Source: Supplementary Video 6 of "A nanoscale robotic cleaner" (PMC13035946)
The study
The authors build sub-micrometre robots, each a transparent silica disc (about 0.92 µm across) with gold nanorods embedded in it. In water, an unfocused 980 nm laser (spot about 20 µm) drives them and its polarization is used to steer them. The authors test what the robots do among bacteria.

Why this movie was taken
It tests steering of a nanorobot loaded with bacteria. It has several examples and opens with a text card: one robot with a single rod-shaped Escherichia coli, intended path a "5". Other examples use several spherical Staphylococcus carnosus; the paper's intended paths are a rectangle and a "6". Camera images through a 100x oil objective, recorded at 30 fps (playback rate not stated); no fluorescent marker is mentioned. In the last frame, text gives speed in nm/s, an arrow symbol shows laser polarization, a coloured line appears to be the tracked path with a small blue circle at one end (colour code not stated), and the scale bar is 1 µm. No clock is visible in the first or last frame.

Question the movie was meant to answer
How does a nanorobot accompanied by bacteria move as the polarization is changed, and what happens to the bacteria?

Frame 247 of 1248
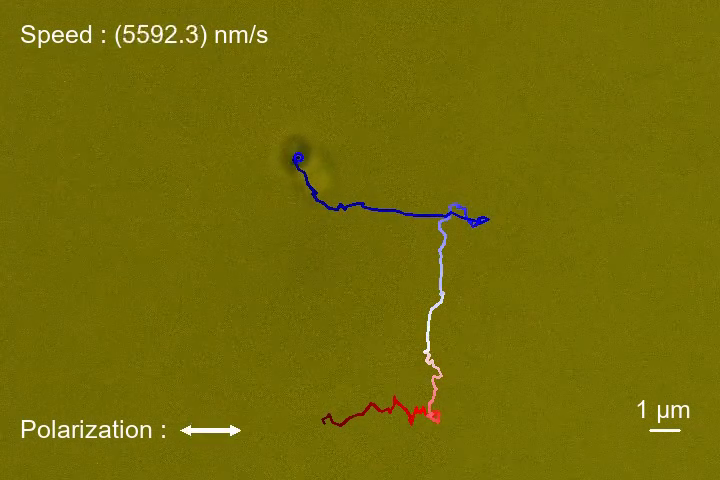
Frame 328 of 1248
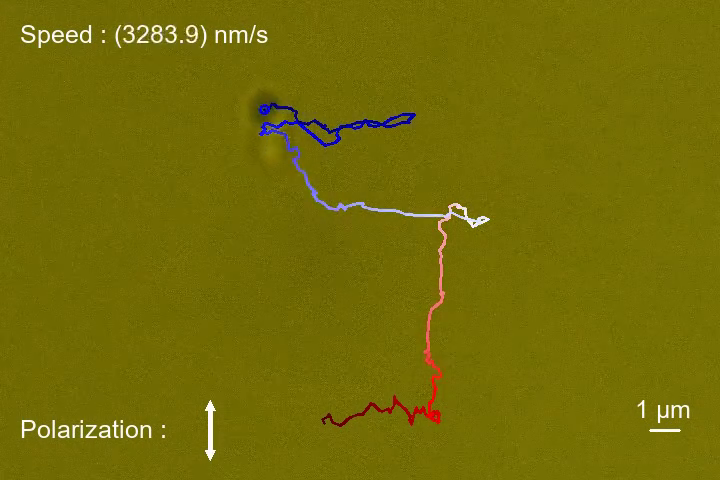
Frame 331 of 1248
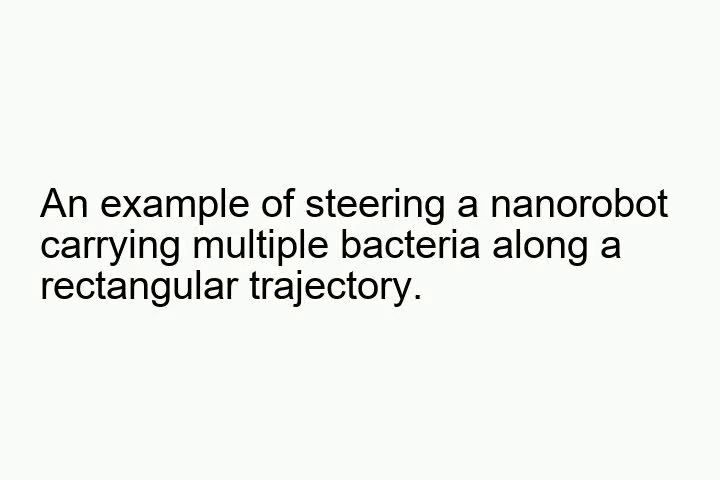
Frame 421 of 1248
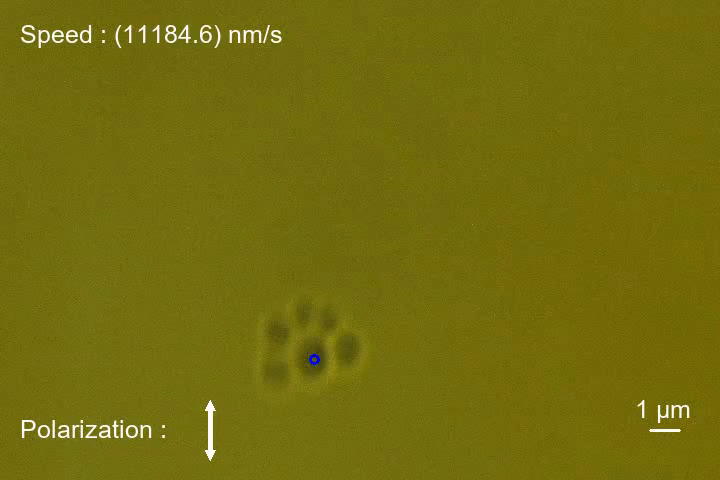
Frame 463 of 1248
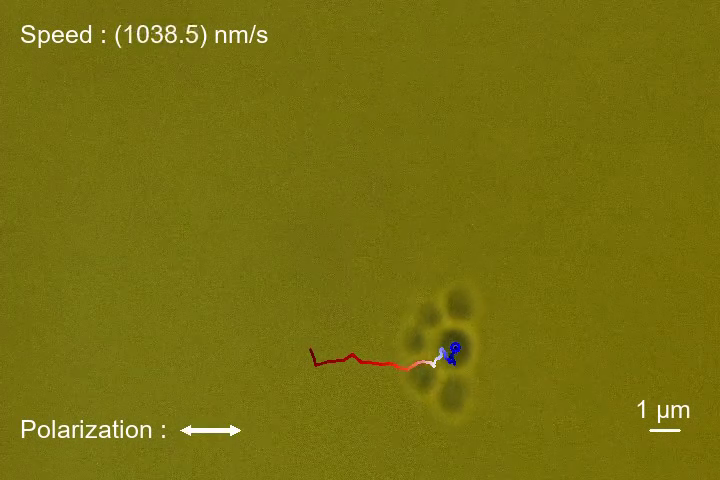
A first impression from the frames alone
Travel axes have a repeatable angular offset whose sign may remember the last turn. Seen: in the rectangle and '6', many legs following counterclockwise turns lie roughly 5-20° clockwise of the ideal direction. Up-going legs lean one way, down-going legs the opposite way, and leftward legs tilt up, so opposite runs share a tilted axis. Steady drift would bias all legs in one fixed direction, so it fits poorly. After a clockwise turn, the upper stroke of the '5' (247) instead slants strongly counterclockwise. Inference: the robot may stop short of each turn because linear light restores alignment weakly or cargo drag resists it. A fixed camera-polarizer misalignment, residual ellipticity or a chiral nanorod arrangement could also explain the rectangle and '6'. Evidence is mixed: the top-bar start in the '5' and the second-side wandering in the rectangle do not fit neatly.

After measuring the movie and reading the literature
Loaded nanorobots run askew; memory unproven
In one movie, light-driven robots carrying bacteria travelled about ten degrees clockwise of the ideal direction on all ten legs after left turns; the tilt does not fade along a leg and empty robots break the rule in several places, so whether it comes from the last turn, the light or the robot cannot be told.

What could not be tested comes first: no loaded robot runs a mirror-image path, and nothing here measures the light or the camera axis. The tilt is seen; its cause is not.

The robot is a small silica disc that linear light aligns, so it should travel perpendicular to the polarization, with circular pulses choosing each turn. I tracked the marker and icon and measured each leg. In Video 6, 10 of 10 legs after a counterclockwise turn lie clockwise of ideal, mean 10.9 degrees, SEM 1.1, in three episodes and all four headings. In the '6', up-going legs lean right and the down-going leg leans left, so steady drift alone fails. Three opening legs are near zero, imprecisely. The clockwise half of the claim is not established: 2 of 5 legs after clockwise pulses are positive, and the striking one (+37 +/- 16) is a 1.8 um stroke.

Does the sign remember the turn? Counting by pulse, 11 of 11 counterclockwise-pulse legs are negative (9 in Video 6, 2 in Video 3), while clockwise-pulse legs are positive in 30 of 44 (Video 2, coarse), 13 of 20 (Video 4) and 6 of 9 (Video 3). That favours handedness. But load, session and handedness are largely confounded, and other results go against it. In Video 4, clockwise throughout, up/down legs go from 5 of 5 positive to 4 of 5 negative. In the '5' of Video 3 both pulse senses are followed by negative offsets, though its last legs curve. Opening legs in Video 3 are already tilted (+6, +17, +21).

The stopping-short mechanism fares worse. The ten legs show no early decay: -8.9 degrees in the first five kept steps, -11.8 afterwards, though the last quarter is only -2.7. From Fig. 3b and disc drag I infer alignment within tens of milliseconds, against legs of 0.6-2.6 s at assumed real-time playback; cargo could slow it.

I favour, at about even odds, a bias in the locked direction from imperfect light or robot asymmetry. The supplement uses two electro-optic modulators, and the spin torque rivals the restoring torque, so residual ellipticity could twist the rest angle; but about 0.4 circularity would be needed, and an unrelated bias does not predict 11 of 11.

The paper draws these tracks (Fig. 4f-h) and reports microrobot angular spread; I found no signed offset in the passages read. Figs 1, 2 and 5 were not opened. The source is the only paper opened; three searches gave distant abstracts. Verdict: a real tilt in one movie, cause undecided, useful mainly as a calibration warning.

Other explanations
1. Handedness-dependent offset: stopping short, or a lasting effect of the pulse on light or cargo (about 20%). For: 11 of 11 CCW-pulse legs negative; CW legs mostly positive (30/44, 13/20, 6/9); three Video 6 opening legs near zero. Against: no decay within legs; sign reversal at fixed handedness in Video 4; Video 3 '5' negative after CCW (-8.6, -18.7) and CW (-37, -31; these legs curve as the path of a '5' would, so weak evidence); 2 of 5 in Video 6. Alignment time estimated at 10-30 ms from Fig. 3b and disc drag (inference; cargo could lengthen it) against 0.6-2.6 s legs at assumed 1:1 playback. Confounded: CCW legs are mostly loaded, CW legs mostly empty.
2. Chiral nanorods or lopsided cargo, body-fixed (about 15%). For: same sense in all headings; each loaded robot could have its own offset. Against: sign change within one robot in Video 4; opening legs near zero.
3. Camera-to-polarizer rotation alone (about 8%). For: one sign in all headings. Against: sign differs within Video 4 and between movies unless realigned.
4. Radial force, flow or drift (about 4%). Against: up and down legs on the right of the '6' tilt oppositely. Not tested by regression on position; curved legs in Videos 2 and 4 allow a contribution.
5. Tracking artefact or chance (about 3%). Against: markers overlie drawn tracks; 10 of 10.

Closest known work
PMC13035946 (source paper; passages and Figs 3, 4 opened) is the only paper opened: same robots and tracks, self-correcting torque, microrobot angular spread. Left as new: the signed leg offset in the loaded tracks, measured here, and its incomplete association with pulse handedness.
Abstract only, not opened: PMC10520641, droplets with memory-induced chirality (chemical trails, no alignment to light); PMC5711812, self-propelled bead chains that rotate (no aligning field); PMC13154922, active Janus particles with chiral motion (no polarization lock); PMC12588568, photon-recoil nanomotors, theory.
Three searches returned no turn-dependent heading offset; that is a thin search, not proof of absence.

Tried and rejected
Early head tracking jumped to old track line; fixed with a new continuity cost for Videos 4 and 6 and a robot-shadow tracker for Videos 2 and 3. Remaining failures in Video 2 were cut by limits on error (<10 deg) and offset (<25 deg); cutting by offset could bias its mean, and its within-leg halves are unreliable. Steady drift rejected by opposite lateral motion of up and down legs. Decay after the pulse sought, not found. Leftover circularity of the same handedness as the last pulse would push past the turn, opposite to what is seen after CCW pulses (inference). My first draft called memory 'not supported'; recounting all movies by pulse handedness (11 of 11 CCW negative) made 'cannot tell' fairer. Videos 1, 5, 7, 8 not opened.

